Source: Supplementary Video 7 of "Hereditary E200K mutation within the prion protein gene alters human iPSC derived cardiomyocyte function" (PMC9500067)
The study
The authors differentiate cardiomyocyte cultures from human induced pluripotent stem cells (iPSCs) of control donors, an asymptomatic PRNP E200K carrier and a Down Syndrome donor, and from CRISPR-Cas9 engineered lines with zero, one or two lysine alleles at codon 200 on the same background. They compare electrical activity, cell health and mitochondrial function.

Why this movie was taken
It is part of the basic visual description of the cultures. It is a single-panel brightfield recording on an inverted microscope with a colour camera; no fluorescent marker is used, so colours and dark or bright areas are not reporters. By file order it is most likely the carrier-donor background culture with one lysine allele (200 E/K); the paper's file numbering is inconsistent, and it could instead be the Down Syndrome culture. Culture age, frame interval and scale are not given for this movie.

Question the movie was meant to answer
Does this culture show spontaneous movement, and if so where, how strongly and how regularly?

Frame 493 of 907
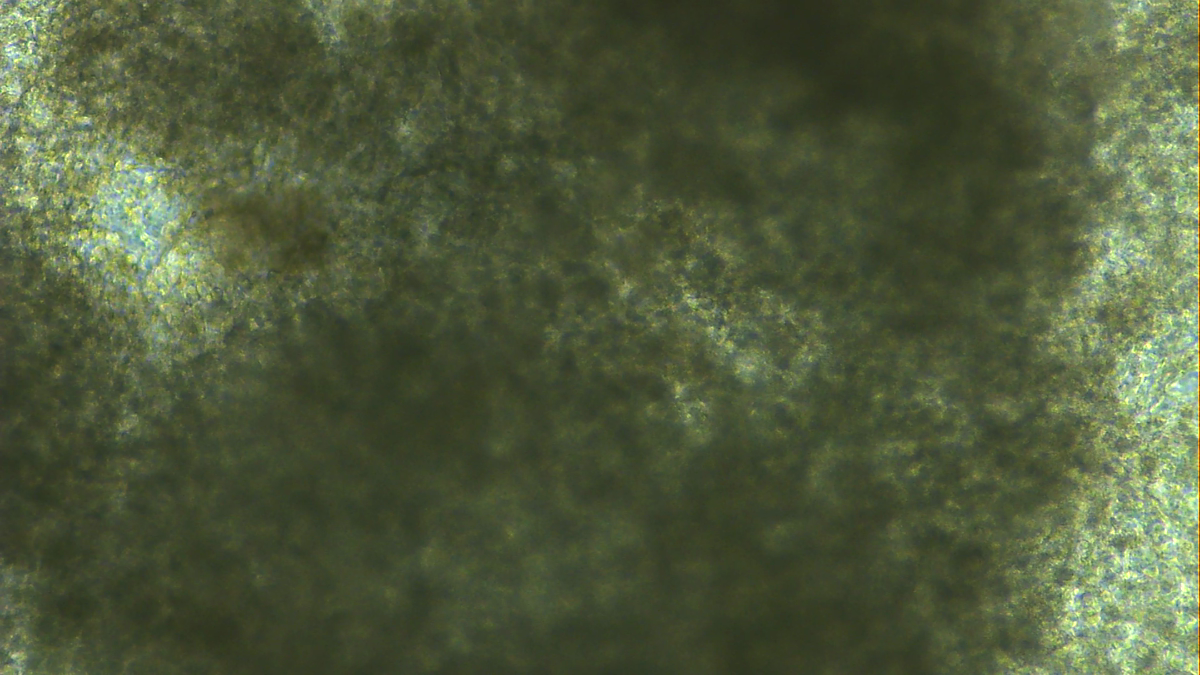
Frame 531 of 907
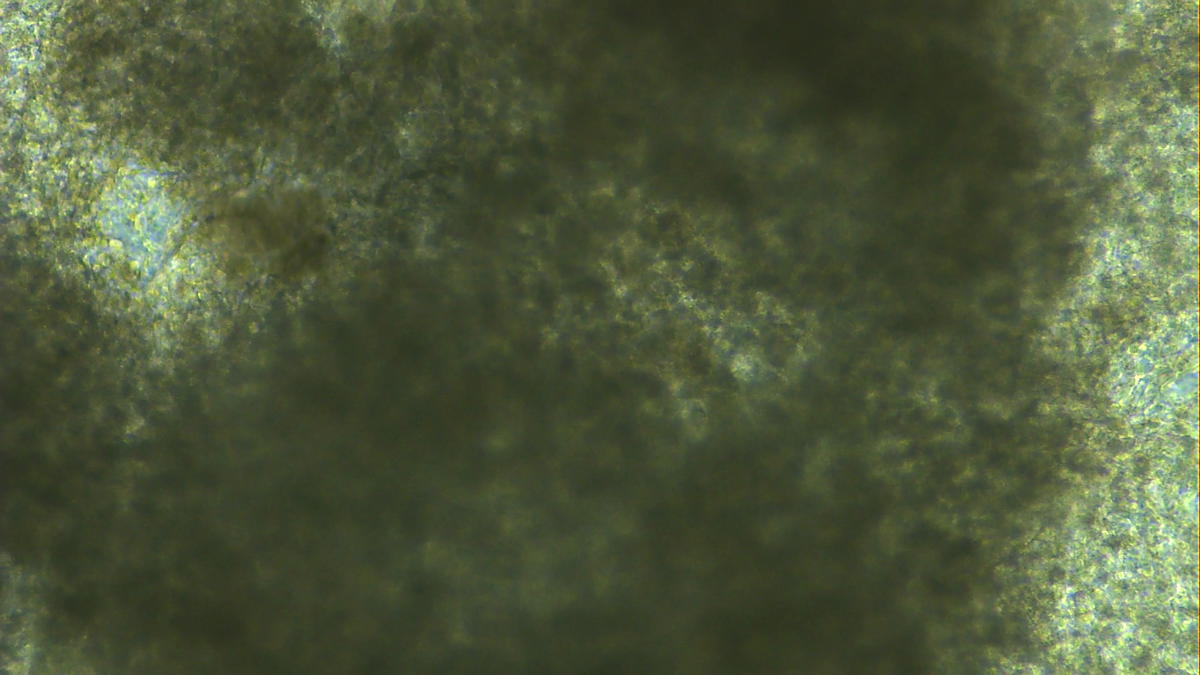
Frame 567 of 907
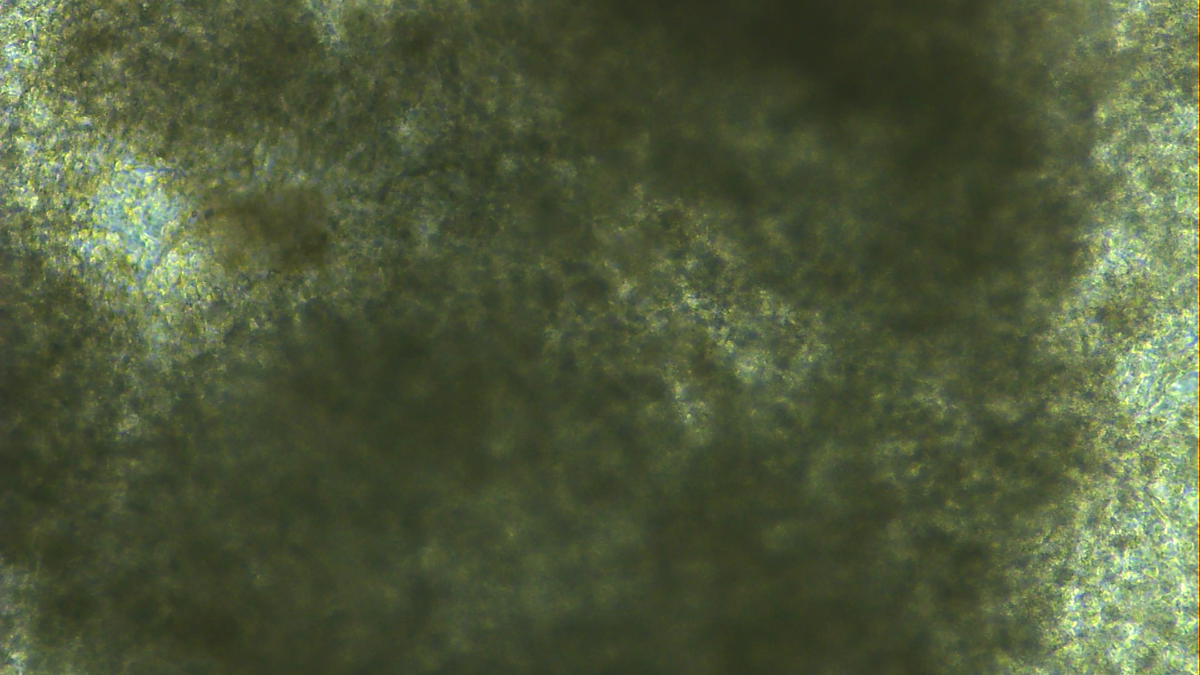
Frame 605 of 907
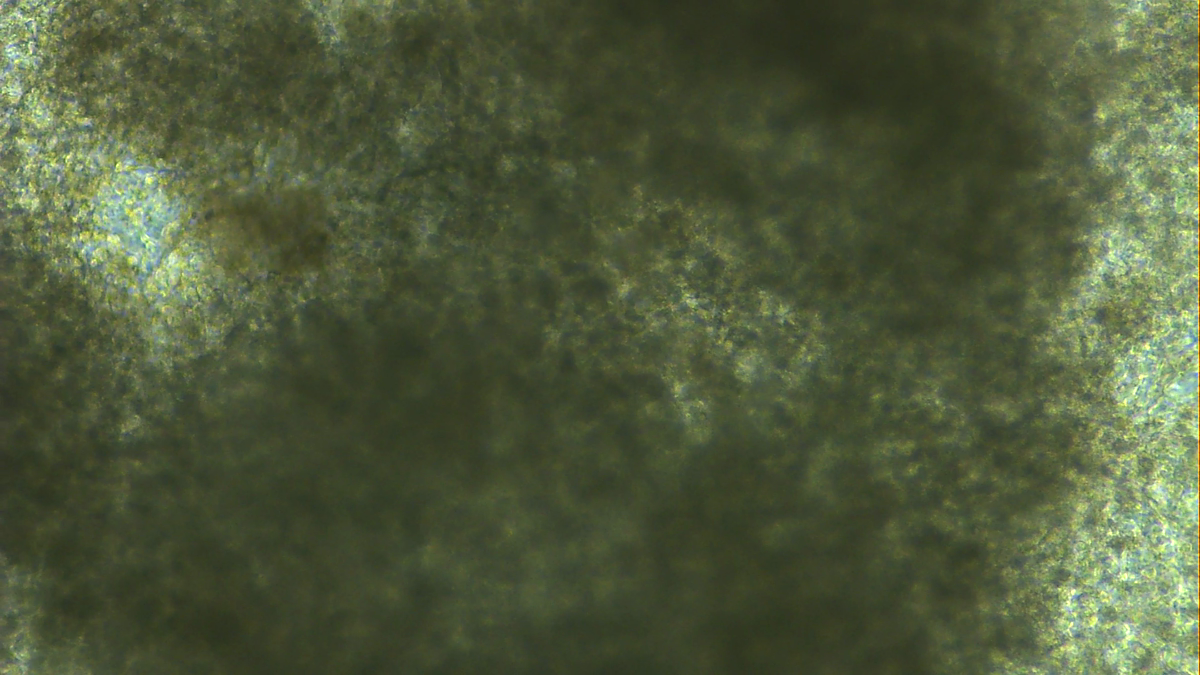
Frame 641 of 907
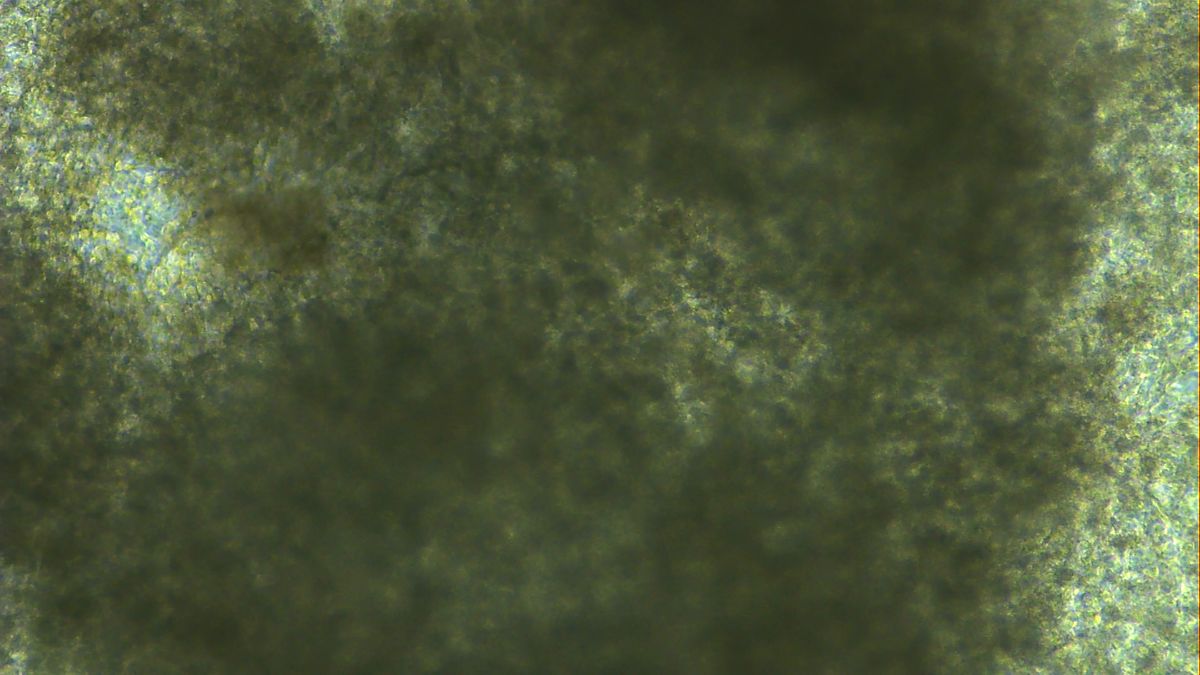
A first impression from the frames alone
Long and short cycles alternate strictly during the slow phase. Seen: from the fourteenth to the twenty-second beat, the intervals in my notes run about 37-38, 36, 38, 36, 39, 36, 38, 36 frames. The short cycles are nearly constant and only the long ones vary. The tissue then stays near 36, as if the extra delay on every second beat had switched off. Reach does not alternate. Inference: a period-two pacemaker rhythm would fit, for example slowly recovering calcium or membrane currents that delay every second diastolic depolarisation, or two nearby sites taking turns to lead. Random jitter or camera timing could also give eight alternating intervals, and reading error is about one frame, so this is suggestive only.

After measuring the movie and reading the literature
Only every second beat interval is unsteady
In this one 26-beat film of a heart-cell culture, every second pause between beats often runs too short or too long while the pauses in between stay almost constant; the cause was not seen.

No second source was seen and container timestamps were unavailable, so what follows shows a timing pattern in one movie, not its cause.

The culture contracts as one: 26 beats about 36 frames apart. Sub-frame timing confirms the reader's alternation: intervals 14 to 21 are 37.6, 35.4, 38.7, 36.2, 38.8, 36.2, 37.5, 36.2, then near 36, with errors of 0.1 to 0.3 frame. The strict run alone is weak evidence: shuffled intervals match its length 29% of the time.

The whole movie says more. Odd intervals drift smoothly. Of 12 even intervals, 9 lie more than half a frame from their odd neighbours, against 0 of 11 odd ones: too short early, one long exception, then too long, then normal. It holds outside the reader's window (p about 0.003 to 0.005), after correction over period classes (p = 0.0003), and with either the early or late large deviations removed. Against it, I chose the test after seeing the series, and within the second half alone the two-sided test misses significance (p about 0.1). The "switching off" is the unsteady class returning to the steady value.

A late or early beat is not made up in the next cycle (slope 0.04, interval -0.05 to 0.11): the pacemaker is reset. Simple calcium memory would be expected to alternate strength or duration; neither does. Two visible leading sites should change the activation map; it does not, within two-frame sampling. A weak nudge once per two cycles fits best, and spheroids of such cells respond to light stimuli with the same signs (PMC12900431). But no second motion was found by an insensitive search, a fixed-period oscillator fits no better than chance, and early deviations jump rather than slide. I give this 35%, chance 28%.

The pattern is absent in Video 4, the one other movie with reasonable power; Videos 5 and 8 could not have shown it reliably. It cannot be tied to genotype. The supplement lists this file as Down Syndrome.

The paper reports raised RR variability; the passages, figures and supplements examined give no interval order. Its DS trace appears, by eye, to carry two spike sizes. Sorting the authors' five-minute array recordings by beat parity, and looking for a second unit near every other beat, would test the idea.

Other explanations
1. Intrinsic period-two memory (slow calcium or current recovery), the reader's first idea: 22%. For: one-in-two structure. Against: amplitude (9.05 v 9.15) and contraction duration (11.99 v 11.92 frames) do not alternate; simple alternans does not naturally keep one class steady while the other changes sign. Untested: calcium or voltage; a purely diastolic effect stays possible.
2. Two sites in view taking turns: 7%. Against: latency map p = 0.76, amplitude map p = 0.80, peak image p = 0.98, odd v even. Two-frame sampling limits this.
3. Chance clustering of one-off perturbations on even intervals: 28%. For: one 26-beat movie, post-hoc statistic, weak within the second half alone, not repeated. Against: 9 of 12 v 0 of 11; p = 0.0003 corrected over period classes.
4. Camera or encoder timing: 8%. Against: no duplicate frames (smallest difference 0.71); waveforms overlay; steady runs in Videos 4 and 5; encoder spikes recur about every 15 kept (30 file) frames, not every two beats. The needed check, container timestamps, could not be run, so dropped diastolic frames are not excluded.

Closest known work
Nearest: PMC12900431 (opened, passages), phase resetting of hiPSC-CM spheroids by light. Same: direction of reset, N:M locking, cycle re-established; parasystole analysed in patient ECGs. Left as new: unstimulated culture with one labile and one steady interval class; no source identified here.
PMC6403385 (opened, passages): hiPSC-CM Poincare plots, positive beat-to-beat correlation; here lag-one is negative, not significantly over the whole movie.
PMC8178324 (opened, passages): cluster interval variability by CV; no match for 'alternat'.
PMC5797104 (abstract only): theory of entrainment by a mechanical probe.
PMC9541716 (abstract only): active force contributes to beat variability in murine cultures.

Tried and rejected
Alternation of amplitude, contraction duration, latency map, peak image, late-diastolic image: none. Second motion in diastole: none significant, low sensitivity. Alternating-run length: not unusual; period-three class: none; fixed-period external oscillator: not better than reshuffled. Encoder period: about 30 file frames, not two beats. Lag-one in whole movie and in intervals 1-12, two-sided parity in intervals 13-21 and 13-25: not significant. Same parity test in Videos 4, 5, 8: negative, but low power in 5 and 8.

